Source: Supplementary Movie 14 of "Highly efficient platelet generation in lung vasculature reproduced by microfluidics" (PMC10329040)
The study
The authors study how megakaryocytes, the large precursor cells of platelets, make platelets in mouse lung vessels, in a microfluidic chamber and in bone marrow, and test the role of the actin regulator Tropomyosin 4 (TPM4) using Tpm4-/- mice.

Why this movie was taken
To watch megakaryocytes in the marrow of living mice, for comparison between wild-type and Tpm4-/- animals. The opening card labels this file wild-type. It is intravital two-photon imaging of the calvarium (skull) bone marrow of anaesthetised mice, 20x water objective. Cyan: megakaryocytes and their derivatives, also platelets (intravenous anti-GPIX-AlexaFluor 488). Red: marrow vasculature (intravenous anti-CD105-AlexaFluor 546, labelling endothelial cell membranes, plus AlexaFluor 546-labelled BSA). The file has a text card and numbered examples (the last frame is "Example 4"); white arrows were added by the authors. Scale bar 50 µm. The frame interval is not known, and no clock is visible in the frames seen.

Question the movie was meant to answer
What shapes and behaviours do wild-type megakaryocytes show in living bone marrow over time, and where are they relative to the vessels?

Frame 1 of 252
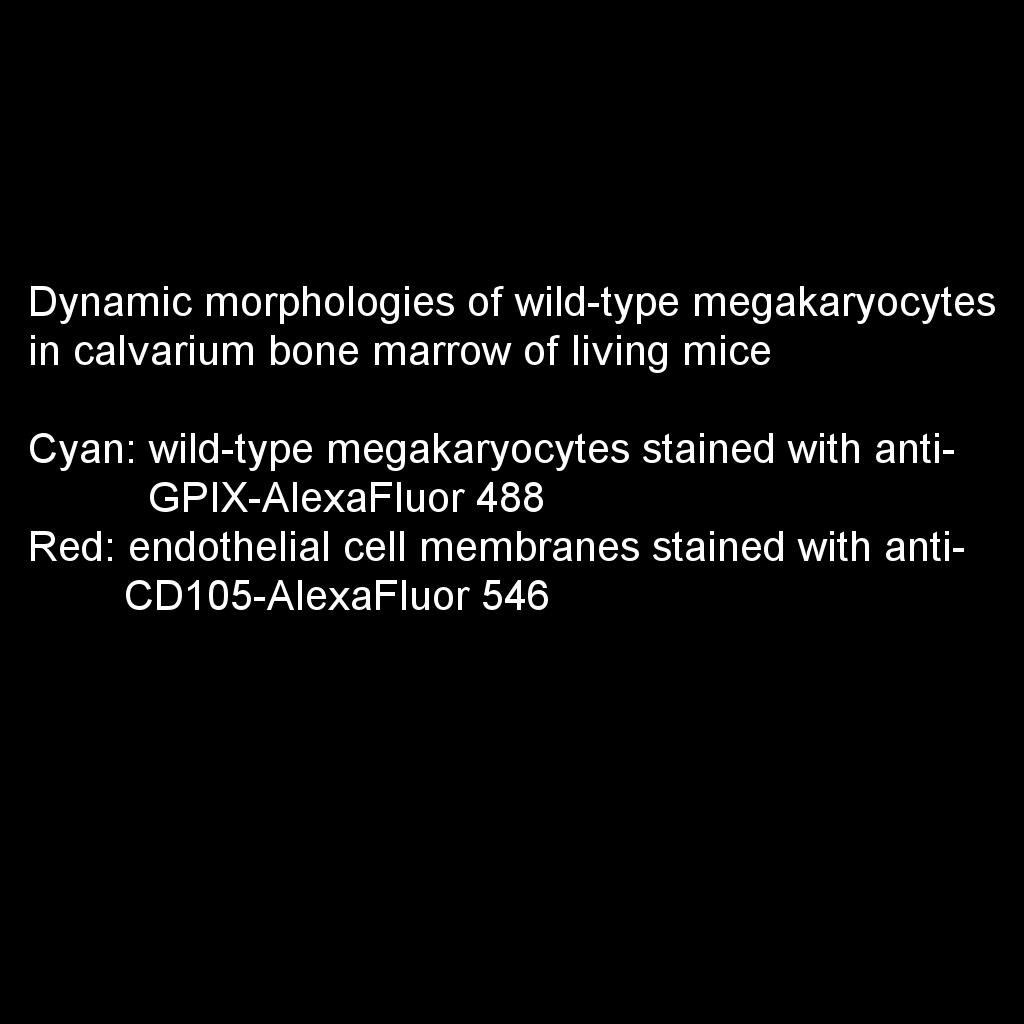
Megakaryocytes are giant polyploid cells of the bone marrow, and each can give rise to hundreds or thousands of platelets. They mature among other blood-forming cells, often against the sinusoids, the thin-walled vessels that drain the marrow. From other work, a mature megakaryocyte uses its internal demarcation membrane as a reserve and pushes protrusions into sinusoids. In culture these are thin proplatelets driven by microtubules; in living mouse marrow, electron microscopy found mostly large protrusions without microtubule bundles, fed by fusion of internal membrane with the surface [PMC6211653]. Whole cells or large fragments may also enter the circulation and travel to the lung. Actin has to anchor the cell, open a path through the vessel wall and still allow remodelling, which is why the study tests TPM4, a tropomyosin that controls which proteins bind particular actin filaments.

Anti-GPIX marks the GPIb-IX-V receptor complex on megakaryocytes, their fragments and platelets, so small labelled bodies in a vessel need not be newly released. Anti-CD105 outlines the endothelium, and labelled albumin, listed in the background, should help show the plasma space.

The frame holds only the title card, which identifies wild-type calvarial marrow in living mice, so no cell state can be read yet. The coming examples should show whether TPM4-sufficient megakaryocytes stay rounded, extend processes or shed pieces, and on which side of the vessel wall.

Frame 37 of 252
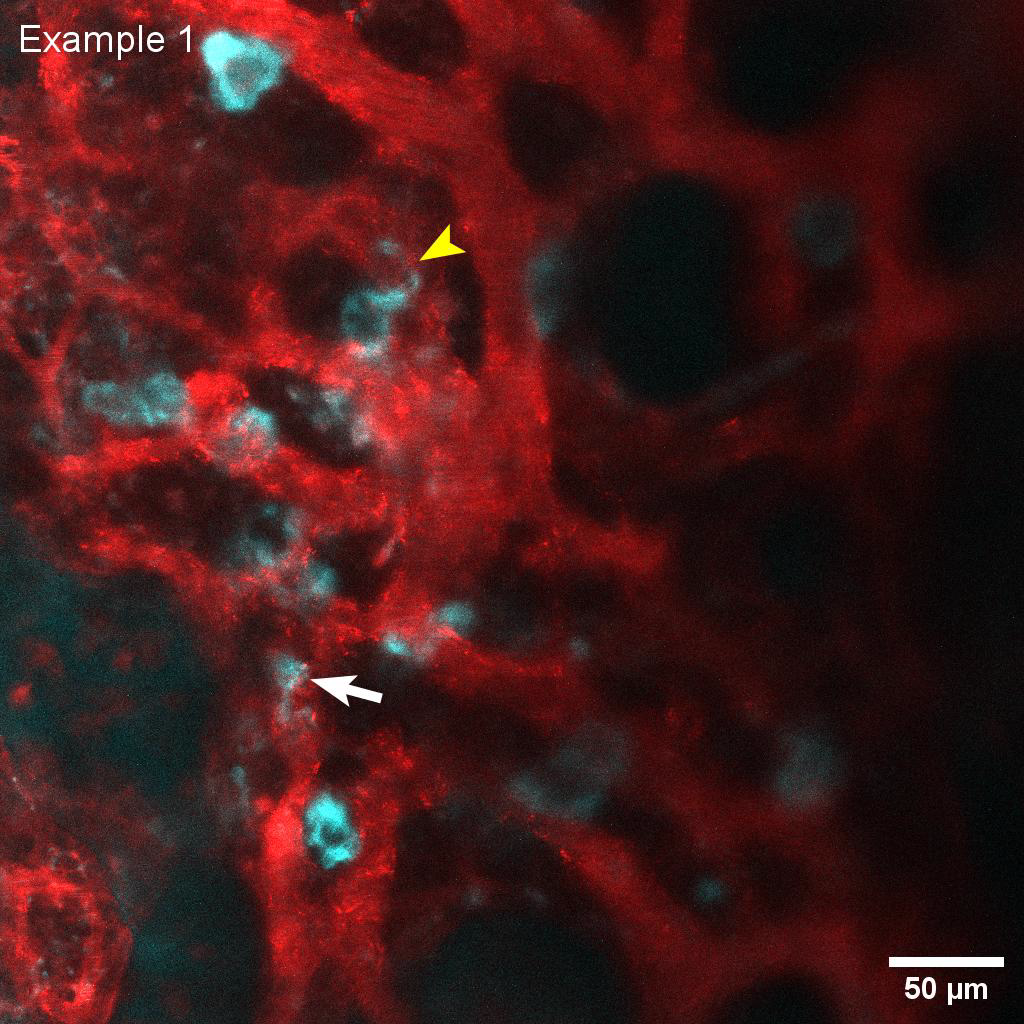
Wild-type megakaryocytes sit among a dense network of sinusoids, and neighbouring cells differ in shape. Several are compact, about 20–35 µm across, and lie against or over vessels. Some have a GPIX-bright rim around a dim centre, as expected if the antibody labels surface and accessible demarcation membranes but not the polyploid nucleus.

The cell at the arrowhead is polarised: its rounded body gives off a thick, curved process roughly 25 µm long over the vessel-rich area, with a small labelled body just beyond the tip. This is probably an early proplatelet, which from work in culture would be driven by microtubules, or a broader protrusion, which in mouse marrow lacks microtubule bundles and grows by adding internal membrane to the surface [PMC6211653]; light microscopy cannot tell the two apart. At the white arrow, an irregular GPIX-positive body about 33 µm long lies along a sinusoid and could be a fragmenting megakaryocyte, the end of a protrusion or clustered platelets.

This is the first view of living marrow, so growth or release cannot yet be judged, and a single optical plane cannot prove that the process has crossed the endothelium.

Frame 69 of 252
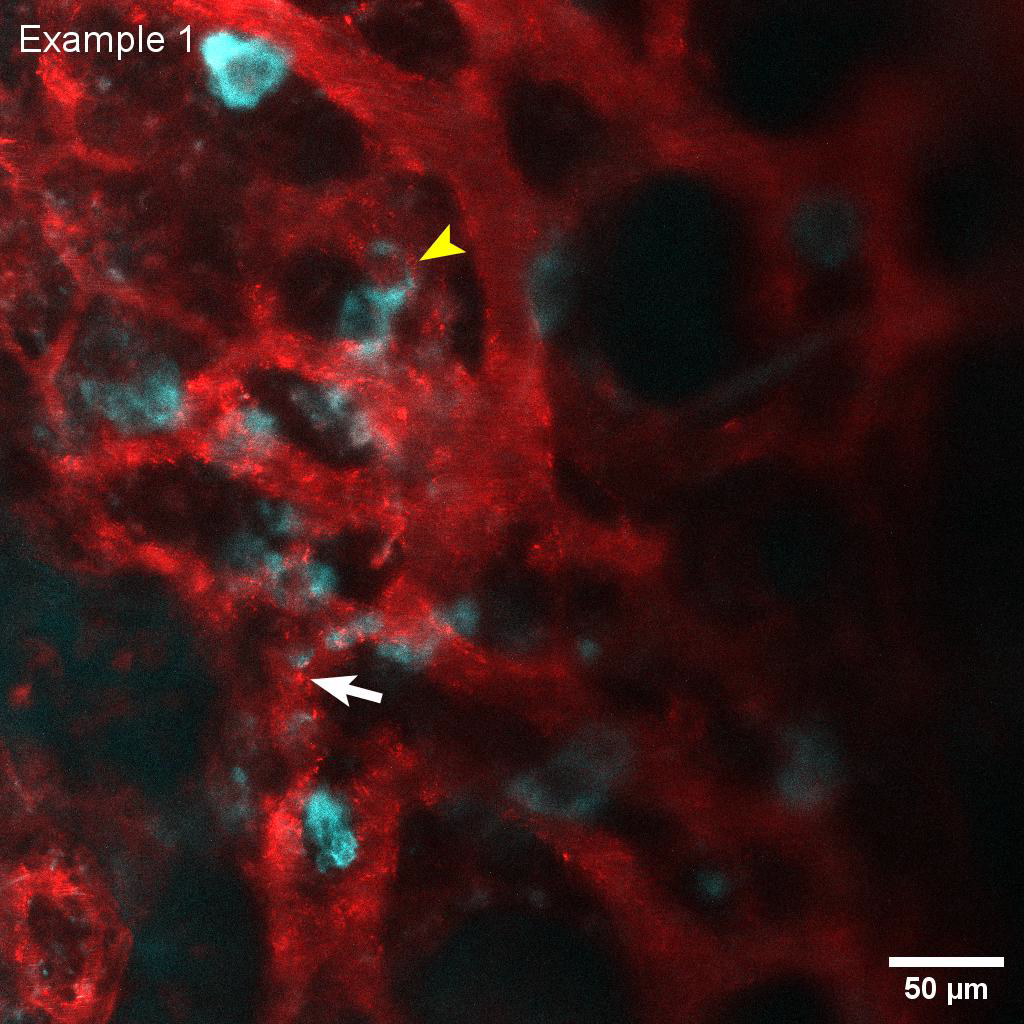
The GPIX-positive body at the white arrow sheds material along the sinusoid in two rounds, while the megakaryocytes around it hold position. First, while still anchored, it pushes out a thin thread that lengthens from about 7 to 25 µm in six frames (41–47). The thread comes free at its base, slides away along the vessel at about 3 µm per frame and is lost by frame 53. This is the most proplatelet-like behaviour so far, though microtubules are not reported here.

The parent body recovers a compact outline, then near frame 60 begins to leave as well. It creeps roughly 16 µm along the same route, stretches, and by frame 69 has separated into a beaded strand about 30 µm long and a trailing piece about 14 µm long. Neighbouring cells and vessels keep their outlines, so focal drift does not explain this. The slow, stepwise movement is unlike freely flowing platelets; the material probably drags along or is tethered to the vessel wall, pulled by blood.

The arrowhead megakaryocyte keeps its curved process, which only thins slightly at the tip late on, so it shows neither steady growth nor clear retraction; small cyclic focal shifts could account for the change.

The bright cell within the vessel-rich area below loses its ring-like look as its dim centre fills in, by membrane rearrangement or a slightly different depth.

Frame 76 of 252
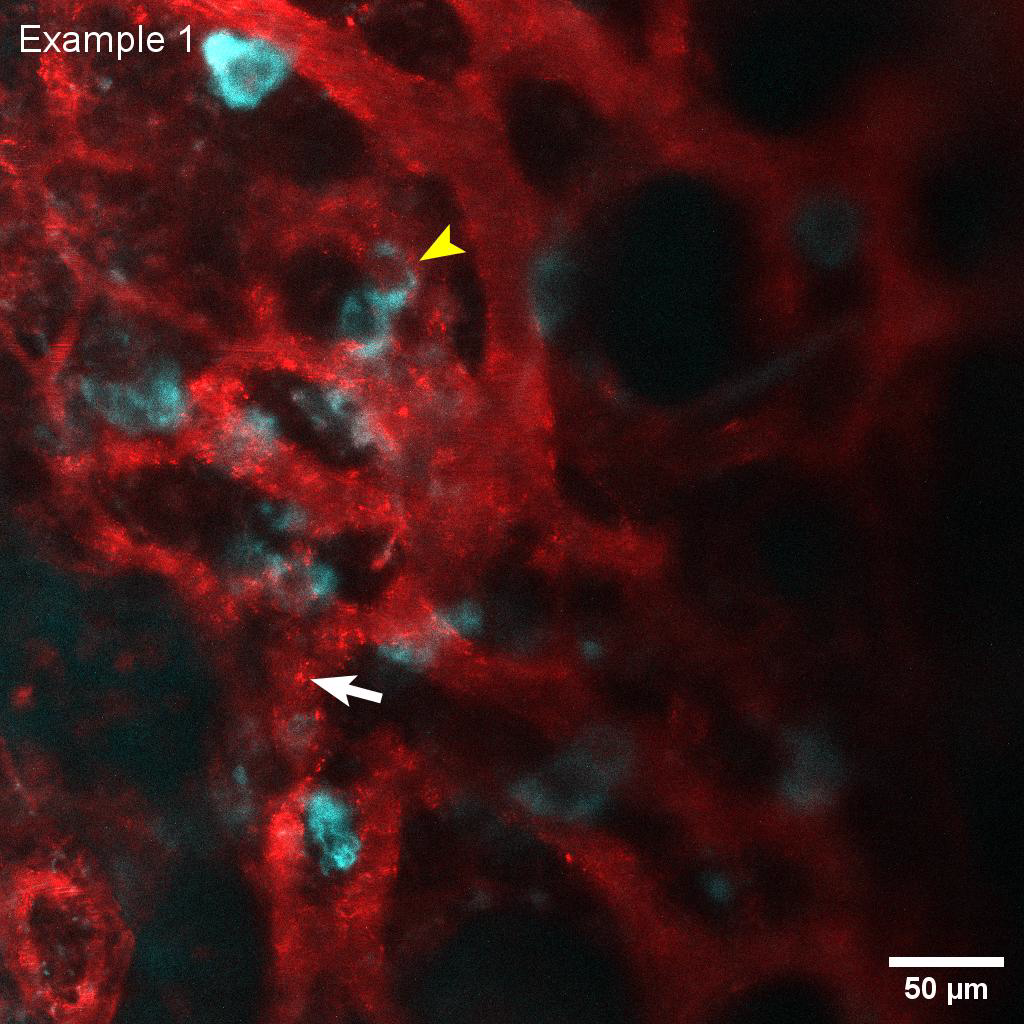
The sinusoid now carries off the last of the GPIX-positive body that had lain at the white arrow, and nothing is left at its original site. The leading beaded strand, about 30 µm long when last seen, is gone within one frame. The trailing piece, about 15 µm long, slides a few micrometres further along the same vessel over the next frame and is gone by frame 72. The labelled mass farther along the vessel was there from the start and is not their source; it stays in place and only dims a little, like the rest of the field. Because neighbouring cells and vessels barely change, focal drift is unlikely.

This is the clearest release in the example so far: a large megakaryocyte-derived body that first gave off a thread has itself let go and left piece by piece. That fits large fragments entering the blood, as known from other work, with flow probably taking each piece once its hold fails. Its passage farther downstream is not seen, and its parent megakaryocyte cannot be identified in this plane.

The arrowhead megakaryocyte keeps its body, its thin curved tip and the nearby small body, so its process is stable.

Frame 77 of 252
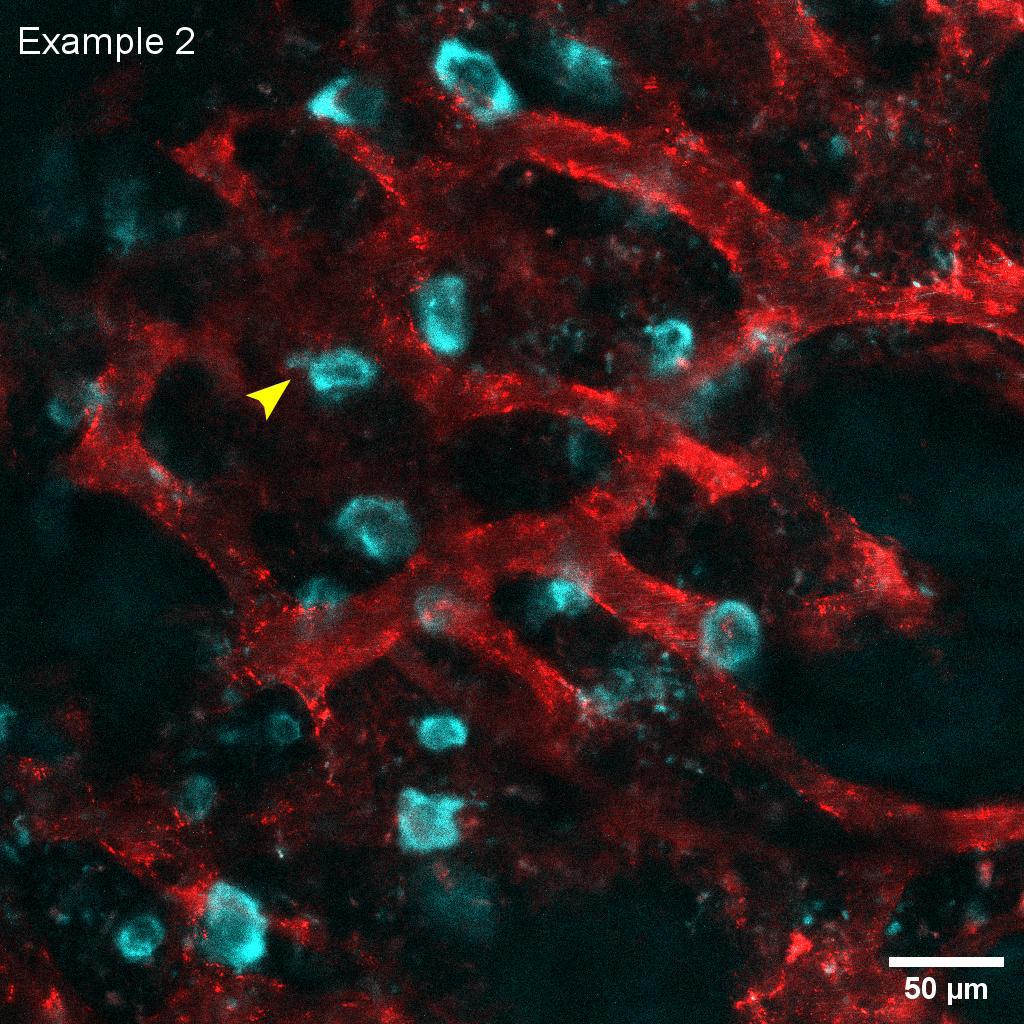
The movie has cut to a second wild-type field, so the differences from the last frame are not cell behaviour, and the fate of Example 1's strand remains unknown.

Here most megakaryocytes look compact: rounded or oval bodies about 15–30 µm across, many with a GPIX-bright rim around a dimmer, probably nuclear, centre. Several abut the branching sinusoids, and one presses against a vessel's outer edge, but others lie in the spaces between clearly outlined vessels. Contact with a sinusoid is therefore common but not universal in this plane.

The arrowhead megakaryocyte carries a blunt, dim protrusion about 10 µm long on one side. It could be an early proplatelet or an exploratory, actin-rich extension; only its later growth or withdrawal can decide. A more angular cell lower in the marrow suggests uneven cortical tension or confinement by neighbours. Granular GPIX-positive material beside one sinusoid could be a fragmenting megakaryocyte or clustered platelets.

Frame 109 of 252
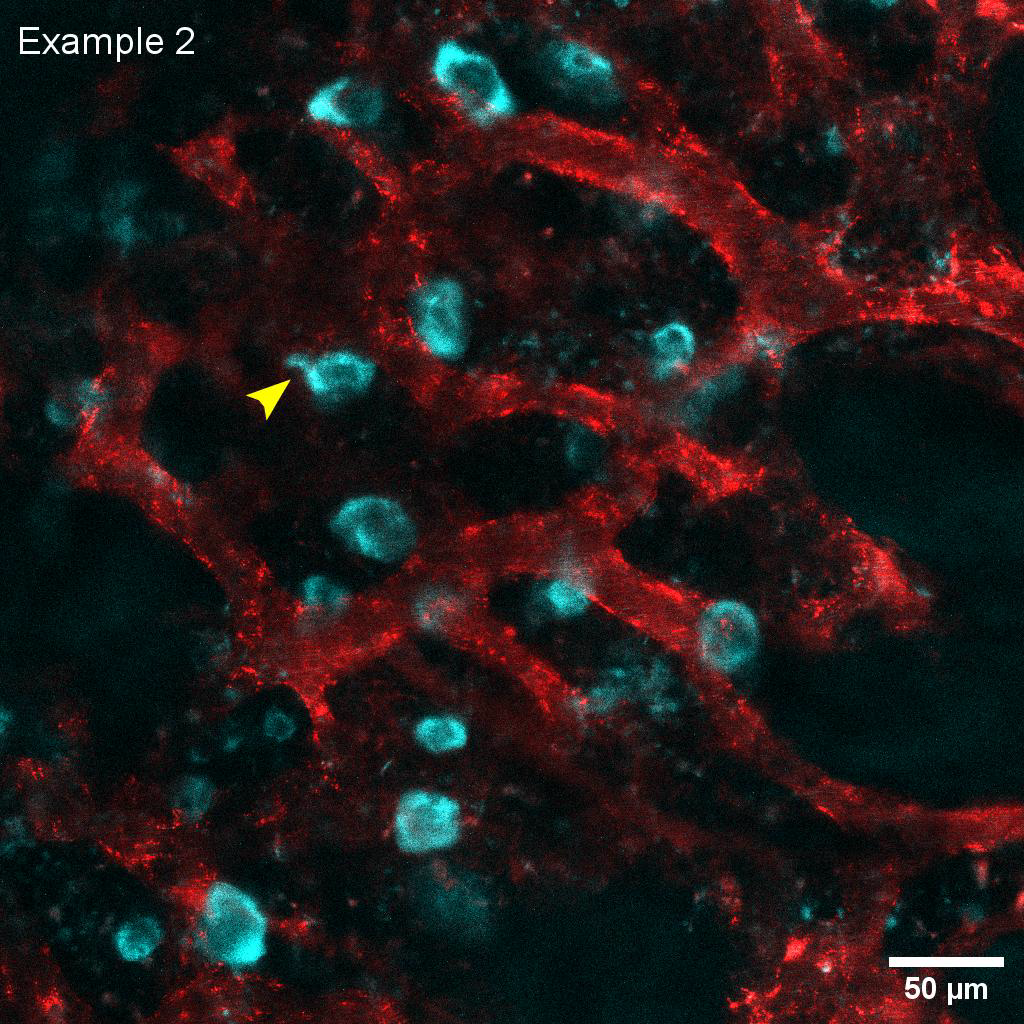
Most wild-type megakaryocytes hold position and keep their compact form, so remodelling here is slow and local, with no strand released. The arrowhead cell keeps its single protrusion, which becomes a sharper, brighter GPIX-positive knob on a narrower neck but stays about 10 µm long. Its persistence argues against a brief bleb, yet without elongation it is not clearly a proplatelet; it may be a stalled or very early one, or an actin-supported extension. No sharply outlined vessel lies at its tip in this plane.

The angular megakaryocyte gradually loses its pointed corners and becomes rounder, probably as it withdraws small protrusions and its actomyosin cortex evens out tension. A slight focal change could contribute, since another cell's ring comes into clearer view.

The granular GPIX-positive material beside the sinusoid softens but stays put, which makes freely flowing platelets unlikely; a fragmenting or ruffled megakaryocyte, or lodged platelets, remain possible.

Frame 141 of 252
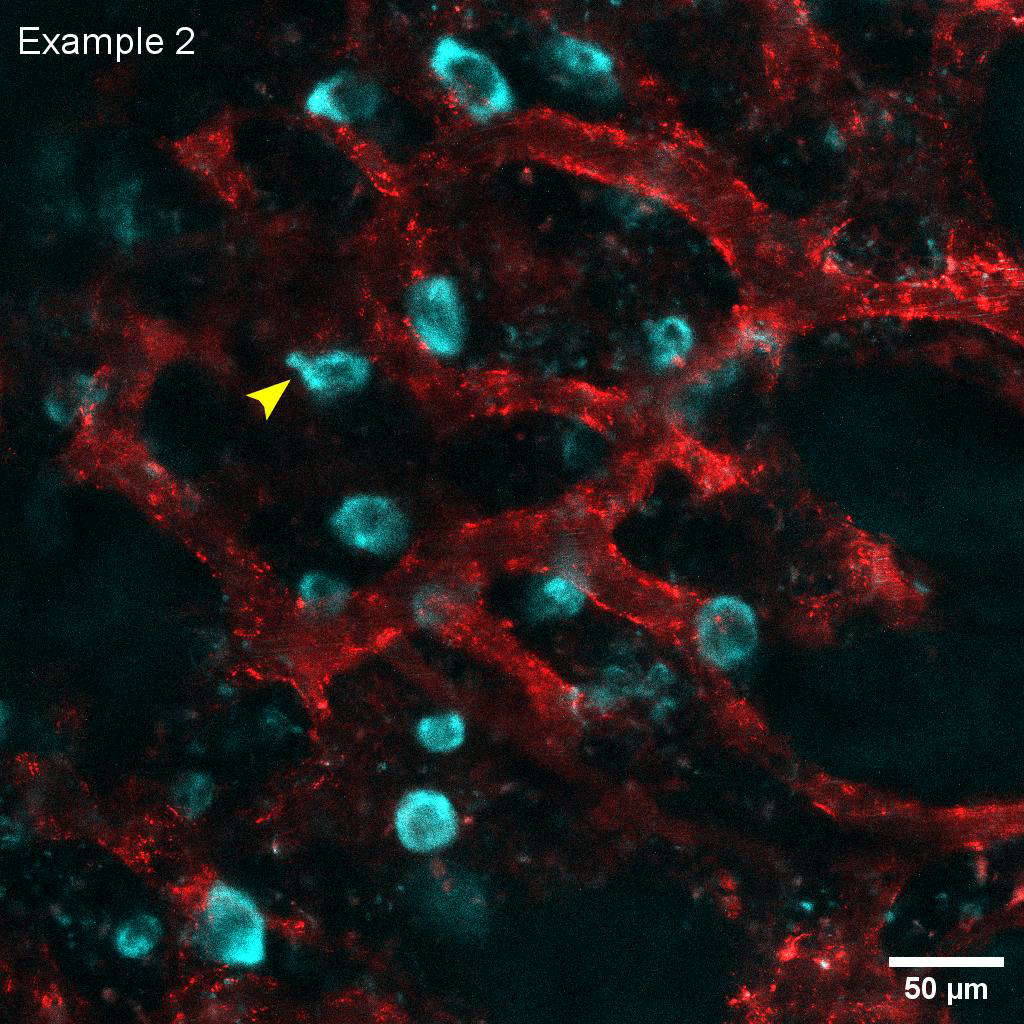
Wild-type megakaryocytes in this field stay in place and keep adjusting their surfaces, and none commits to a long proplatelet or visibly sheds a piece. The arrowhead cell still carries its short protrusion, at most about 10 µm long; its neck now looks broader and the body edge more uneven. Lasting this long without lengthening, it looks more like a stalled or exploratory extension, probably shaped by cortical actin, than microtubule-driven proplatelet growth.

The formerly angular megakaryocyte goes from squarish to nearly circular, mostly in the middle of the interval, and then stays round with a GPIX-bright rim. Its cortical tension has probably evened out, so shape change need not lead to platelet release.

The megakaryocyte at the sinusoid fork shows more of a dim body on its marrow side, through spreading or a slight focal change; other cells' dim centres also change. The granular GPIX-positive material rearranges a little but remains, again favouring attached or lodged material over flowing platelets.

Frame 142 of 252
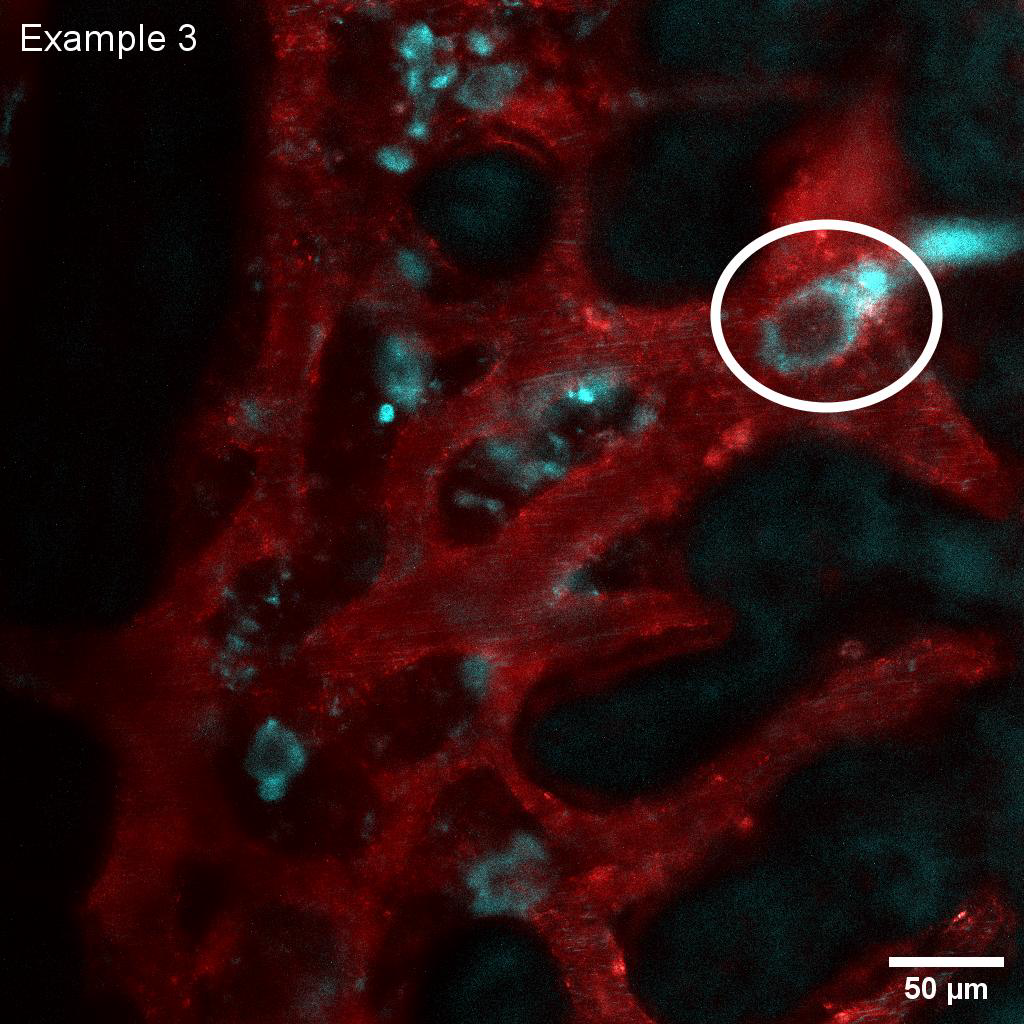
The movie has cut to a third wild-type field, so nothing here continues from Example 2, whose short protrusion was never seen to grow into a proplatelet or to be released.

The circled megakaryocyte appears to lie within a wide sinusoid junction, with plasma label on nearly all sides. Its body is about 40 µm across: a GPIX-bright rim surrounds a dim, probably nuclear centre about 25 µm across, and membrane is concentrated at one pole in a bright knob. A thick, bright GPIX-positive body lies just beyond the knob, perhaps part of the same cell or a neighbour. This polarity fits a whole cell entering the vessel, or one inside it still anchored at that pole. Vessel label over its centre, about half as strong as in the open lumen, could also mean that it sits above or below the lumen.

Fine streaks along the sinusoids suggest flowing blood, which could pull on such a cell. Elsewhere, irregular GPIX-positive clusters occupy spaces between vessels, possibly fragmenting megakaryocytes or ones cut obliquely by the plane.

